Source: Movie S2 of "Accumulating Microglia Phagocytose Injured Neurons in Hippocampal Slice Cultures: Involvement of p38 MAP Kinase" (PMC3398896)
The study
The authors culture 300 µm hippocampal slices from 6- to 7-day-old Iba1-EGFP transgenic mice, injure the neurons with NMDA (50 µM for 3 h, after 10-11 days in culture), and study how microglia behave afterwards, including the role of MAP kinases.

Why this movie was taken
It is a close view of microglia and injured cells in the pyramidal cell layer of an NMDA-treated slice; no kinase inhibitor is mentioned for it. Microglia express EGFP (green). Propidium iodide (PI) in the medium labels injured cells, described by the authors as injured neurons (red). Single two-colour panel, inverted fluorescence microscope, 20× objective, 37°C. Images are 20 min apart. Imaging began on day 3 after NMDA; this clip covers 41 h 40 min to 47 h 20 min after imaging began, about 18 distinct images. No clock or scale bar is visible in the two frames checked, and the movie's scale is not stated.

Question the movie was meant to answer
How do the green microglia and the red PI-positive cells behave in relation to each other over time, and does either change in position, shape or brightness?

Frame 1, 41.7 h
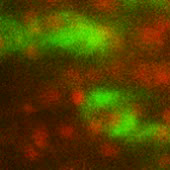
The system is the pyramidal cell layer of a cultured hippocampal slice, where microglia share space with neurons injured by NMDA. Excess NMDA-receptor activation floods neurons with calcium. Once their membranes fail, PI enters and binds nucleic acids, so each PI-positive body is most likely the nucleus of a dead or dying neuron. Iba1-driven EGFP fills the microglia, the brain's resident phagocytes. In healthy tissue they survey with fine branches. In other injury models, released nucleotides such as ATP attract them to damaged neurons, and exposed phosphatidylserine marks those neurons for engulfment [PMC8707068]. The movie tests whether microglia approach, hold or clear these neurons.

More than four days after NMDA, neuronal corpses remain scattered through the layer, some strongly PI-labelled and others faint. The microglia have thick, rounded or elongated bodies without resolvable fine branches, consistent with an activated, amoeboid state, though blur could hide thin processes. The largest EGFP mass may be more than one cell. Below it, one microglial body lies beside a compact, bright PI-positive neuron, and a second body lies below that one. A faint EGFP band joins the two on the corpse's side, around a darker pocket with other PI-labelled bodies at its edge, so they may be two lobes of one cell. That arrangement suggests contact or early engulfment, but widefield overlap through a thick slice could mimic it, so a single frame cannot establish uptake.

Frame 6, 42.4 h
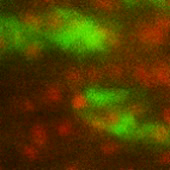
The microglial body beside the compact PI-positive neuron closes on it and makes apparent contact. It changes from a rounded mass into a wedge with its broad end against the corpse and a tapering tail behind. This is consistent with a phagocyte polarising toward its target, probably through actin-driven protrusion at the contact side. The gap narrows early. The corpse then slips along the microglial edge toward the lower body by a little under half its own width, without moving inward, while nearby PI-positive bodies do not share this displacement, so slice drift is unlikely. A dead neuron cannot crawl, so adhesion and pulling by microglia probably move it.

The faint EGFP-positive arc still runs from beneath the corpse to the lower microglial body, passing around other PI-labelled material. It could be a process of either cell or a bridge within a single cell, perhaps part of a forming phagocytic cup. The corpse remains as strongly PI-positive as before and is not surrounded, so this interval supports contact and possible capture, not uptake. The large upper EGFP mass reshapes but stays in place.

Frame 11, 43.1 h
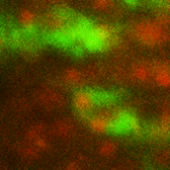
The microglia spread over the compact neuronal corpse, moving from contact toward possible engulfment. At first the upper microglial body only abuts it. By the end, EGFP extends over the corpse and a little past its outer side, down to the faint arc from below, and the corpse has moved inward by about a third of its width. This fits a phagocytic cup, in which actin-driven membrane advances over a target held by receptors. A closed rim is not resolved: EGFP falls off smoothly from the cell's side to the far side, with no dark hole at the corpse, so the membrane may lie over, under or around it. PI dims by less than a fifth, so the nucleus has probably not been digested.

Some PI-positive bodies away from microglia blur in the first step while others sharpen, which points to a focus change rather than clearance. In the same step a second corpse beside the lower microglial body brightens. It was faintly present before, so better focus explains this more simply than a new capture. The large upper microglial mass stays in place but forms a short lobe on its lower edge.

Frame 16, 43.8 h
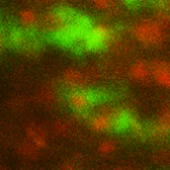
The microglia keep hold of the compact neuronal corpse and build up around it, which strengthens the case for engulfment. In the first 20 minutes the corpse only shifts slightly outward. In the next 20, EGFP broadens on its far side, while the brightest part of the upper microglial body gathers against its inner side and the trailing end fades. The phagocyte is probably moving cytoplasm toward its target and may be carrying it along. The PI-positive core looks smaller but is still distinct. Compaction or early digestion could explain that, but so could EGFP overlap or focus, and closure of a phagosome isn't resolved.

The lower microglial body narrows, and its bright edge draws back from the second corpse, leaving weaker EGFP between them. That corpse stays put, so its capture remains unproven. The large upper microglial mass fills out its upper lobe without leaving its place, suggesting local reshaping. Most PI-positive bodies away from microglia persist nearly in place, so there is no general clearance.

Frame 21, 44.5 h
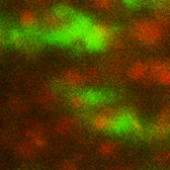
The microglia are loosening or remodelling their cover over the compact neuronal corpse as its PI signal falls by about a third. EGFP over the corpse and on its outer and lower sides thins in the first 20 minutes. By the end, a dim PI-positive remnant sits at the edge of the upper microglial body, whose EGFP also stretches past it as a faint process toward the next PI-labelled body. Other corpses stay bright, so general PI bleaching is unlikely. EGFP over this corpse also falls, so a brighter microglial signal is not hiding the PI. Digestion of nucleic acid or acidification could dim an engulfed nucleus, but a shift in depth could too. The thinning cover weakens the case for engulfment: any enclosure may have been incomplete or transient.

The lower microglial body broadens back toward the second corpse, so its retreat was probably ordinary probing. The large upper mass mostly redistributes: early on, one arm extends toward its EGFP-positive neighbour while its lower lobe fades, then the upper lobe thins into a curved band. Its main body stays anchored, suggesting local protrusion and retraction rather than migration.

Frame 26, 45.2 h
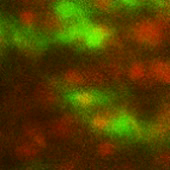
The upper microglial body and the compact neuronal corpse slide past each other, bringing the corpse into the cell's outline and reviving the case for engulfment. The brightest part of the cell advances outward by more than one corpse width while the corpse moves inward by more than half a width, from the cell's edge in the first 20 minutes to beneath its middle by the end. This is expected if the corpse is in a phagosome or deep cup and is drawn in by actomyosin as the cell extends. A cell creeping over or under a fixed neighbour would not explain the corpse's own movement, but EGFP is as bright over the corpse as beside it, so overlap in depth remains possible. PI recovers to its earlier strength even though EGFP over it nearly doubles. The earlier dimming was therefore probably a change in depth rather than irreversible digestion, and EGFP does not hide PI.

The large upper mass first holds its arm against the neighbour, then withdraws most of it within the last step as its upper lobe swells and brightens. Cytoplasm is probably shifting between protrusions around an anchored body. The lower microglial body still abuts the second corpse without clearly enclosing it, and corpses away from microglia largely persist.

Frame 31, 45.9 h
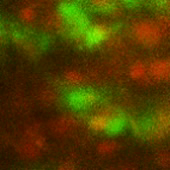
The upper microglial body rounds up with the compact corpse now at its trailing end, as the corpse's PI signal shrinks and fades again. EGFP gathers on the corpse's outer side, ahead of it, while the corpse shifts further inward, so it has passed from the front of the cell toward the rear. By the end only a small, faint PI-positive remnant is left. In zebrafish, phagosomes formed on branches are carried toward the microglial cell body [PMC9674339]; similar transport could explain this path. The PI core halves in area and loses over 40% of its contrast, while EGFP over it hardly changes and the second corpse keeps its PI. Masking and general bleaching are therefore unlikely. Digestion or acidification fits, but this corpse dimmed and recovered before, so movement in depth remains plausible.

The lower microglial body contracts and shifts against the second corpse, whose signal now overlaps more with EGFP. This suggests tighter contact, without clear enclosure. The process trailing behind the lower body brightens, then appears as a patch separated from it by a darker cleft.

The large upper mass loses the stub that remained of its side arm. It becomes a narrower diagonal band and sends a faint process past the PI-labelled material at its lower end, which stays anchored.

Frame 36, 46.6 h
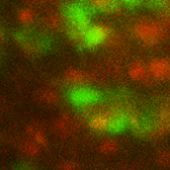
The compact corpse's last PI signal disappears inside the upper microglial body. Within the first 20 minutes no PI-positive core remains above background, as the cell's EGFP brightens and shifts slightly back toward its trailing side, over that spot. The rounded cell becomes a wedge with a faint process trailing above the lower microglial body, and this shape holds through the next step. Neighbouring corpses keep their PI, so the loss is local. EGFP masking is unlikely, because PI stays clear under similarly bright EGFP at the lower end of the large mass. The loss fits an engulfed nucleus being degraded, or its dye fading in an acidifying phagosome. A move out of the focal plane is still possible, since this signal has returned before.

The lower microglial body spreads upward, and its gap from the EGFP patch behind it blurs, which favours that patch being connected cytoplasm. The second corpse keeps its PI at the lower body's edge, so the tighter contact has not progressed to clear uptake.

The large upper mass withdraws its faint process and shortens, then narrows to a neck. Its anchored lower end rounds up, but EGFP over the PI-labelled material there does not increase, so this shows continued overlap or contact rather than progressing engulfment.

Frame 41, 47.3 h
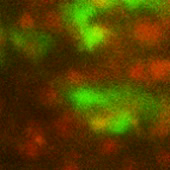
The upper microglial body keeps its place with no PI-positive core returning, which modestly strengthens the case that it engulfed the compact corpse and is degrading it. A change in depth remains possible, but neighbouring corpses still hold their PI. In the last step this cell lengthens along its trailing process, and EGFP broadens there above the lower microglial body, probably as cytoplasm moves into a renewed protrusion.

The lower body compacts and brightens early, while the patch behind it fades and weak EGFP appears higher, along that process. The EGFP linking the upper and lower bodies strengthens at the same time, as if cytoplasm is moving from one rear extension to another. This favours the two bodies being lobes of one cell, though two touching cells are not excluded. The second corpse gains EGFP overlap without losing PI and remains at the lower body's edge, apparently held rather than digested.

The large upper mass stays anchored and necked. Its rounded lower end becomes a wedge, and PI-labelled material still shows at its outer edge, so that contact has not visibly become uptake.

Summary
NMDA overexcitation kills pyramidal neurons, and their failed membranes let PI reach the nuclei. Microglia, filled with Iba1-driven EGFP, act as local phagocytes: they contact, hold and probably engulf corpses by reshaping their actin-rich surface.

At 41.7 h one microglial body lies beside a compact PI-positive corpse. It makes contact by 42.4 h, and the corpse shifts while its neighbours do not. EGFP spreads over the corpse by 43.1 h, without a resolved rim, and thins again by 44.5 h. The cell then extends outward as the corpse moves inward, beneath its middle at 45.2 h and at its trailing end by 45.9 h. Its PI fades, and no core remains from about 46.3 to 47.3 h. A second corpse stays against the lower microglial body throughout, gaining EGFP overlap but keeping its PI. A faint EGFP bridge joins the two bodies, which are probably lobes of one cell.

The large upper mass loses its side arm between about 45.1 and 45.5 h and becomes necked, while its lower end stays anchored against PI-labelled material. Most corpses away from microglia persist, so clearance, if it occurs here, is local and takes hours.

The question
The movie answers it partly. Microglia change shape and position around PI-positive corpses. One approaches and covers a corpse, which moves through the cell's outline from front to rear and loses its PI (41.7, 43.1, 45.2, 45.9 and 46.6 h). Most other corpses stay nearly in place and keep their PI, although blur and brightness vary with focus, most clearly near 42.8 h. This favours engulfment by an individual cell over general PI fading. EGFP masking is unlikely, because PI recovered while EGFP over it rose and stays clear under bright EGFP elsewhere. Uptake is not proven: the signal dimmed and returned once, and widefield overlap can mimic enclosure. In the longer companion movie (Movie S1), both bodies merge and leave about 3 h after this clip. No compact corpse is exposed where it was last seen, whereas the second corpse is left behind, still PI-positive. Removal of the first corpse, by digestion or by being carried away, is therefore likely, and the second was held but not cleared.

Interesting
1. EGFP covers the first corpse, thins, then covers it again (43.1–45.2 h). An early phagocytic cup may have failed and been retried: in zebrafish brain about 40% of microglial cups abort [PMC9674339]. Confidence is low to moderate, because movement in depth could look the same. Confocal stacks every 1–2 minutes, with an F-actin reporter and sparsely labelled microglia, would separate these.

2. The second corpse remains against the lower microglial body for nearly six hours while the first disappears. If the bodies are one cell, limited capacity could explain it: zebrafish microglia engulf one neuron at a time, limited by the centrosome [PMC9674339]. Corpses may instead differ in "eat-me" signals. The difference in fate is clear, but its cause is a guess. A centrosome reporter, phosphatidylserine labelling and a pH-sensitive corpse label would test this and show whether PI loss reflects phagosome acidification.

3. The large mass withdraws its arm while one end stays beside PI-labelled material. It may be anchored by adhesion to a corpse, or it may be two cells coming apart. Anchoring is visible, but its basis is unknown. Multicolour microglia would resolve cell boundaries, and laser removal of the corpse would test whether it holds the cell there.

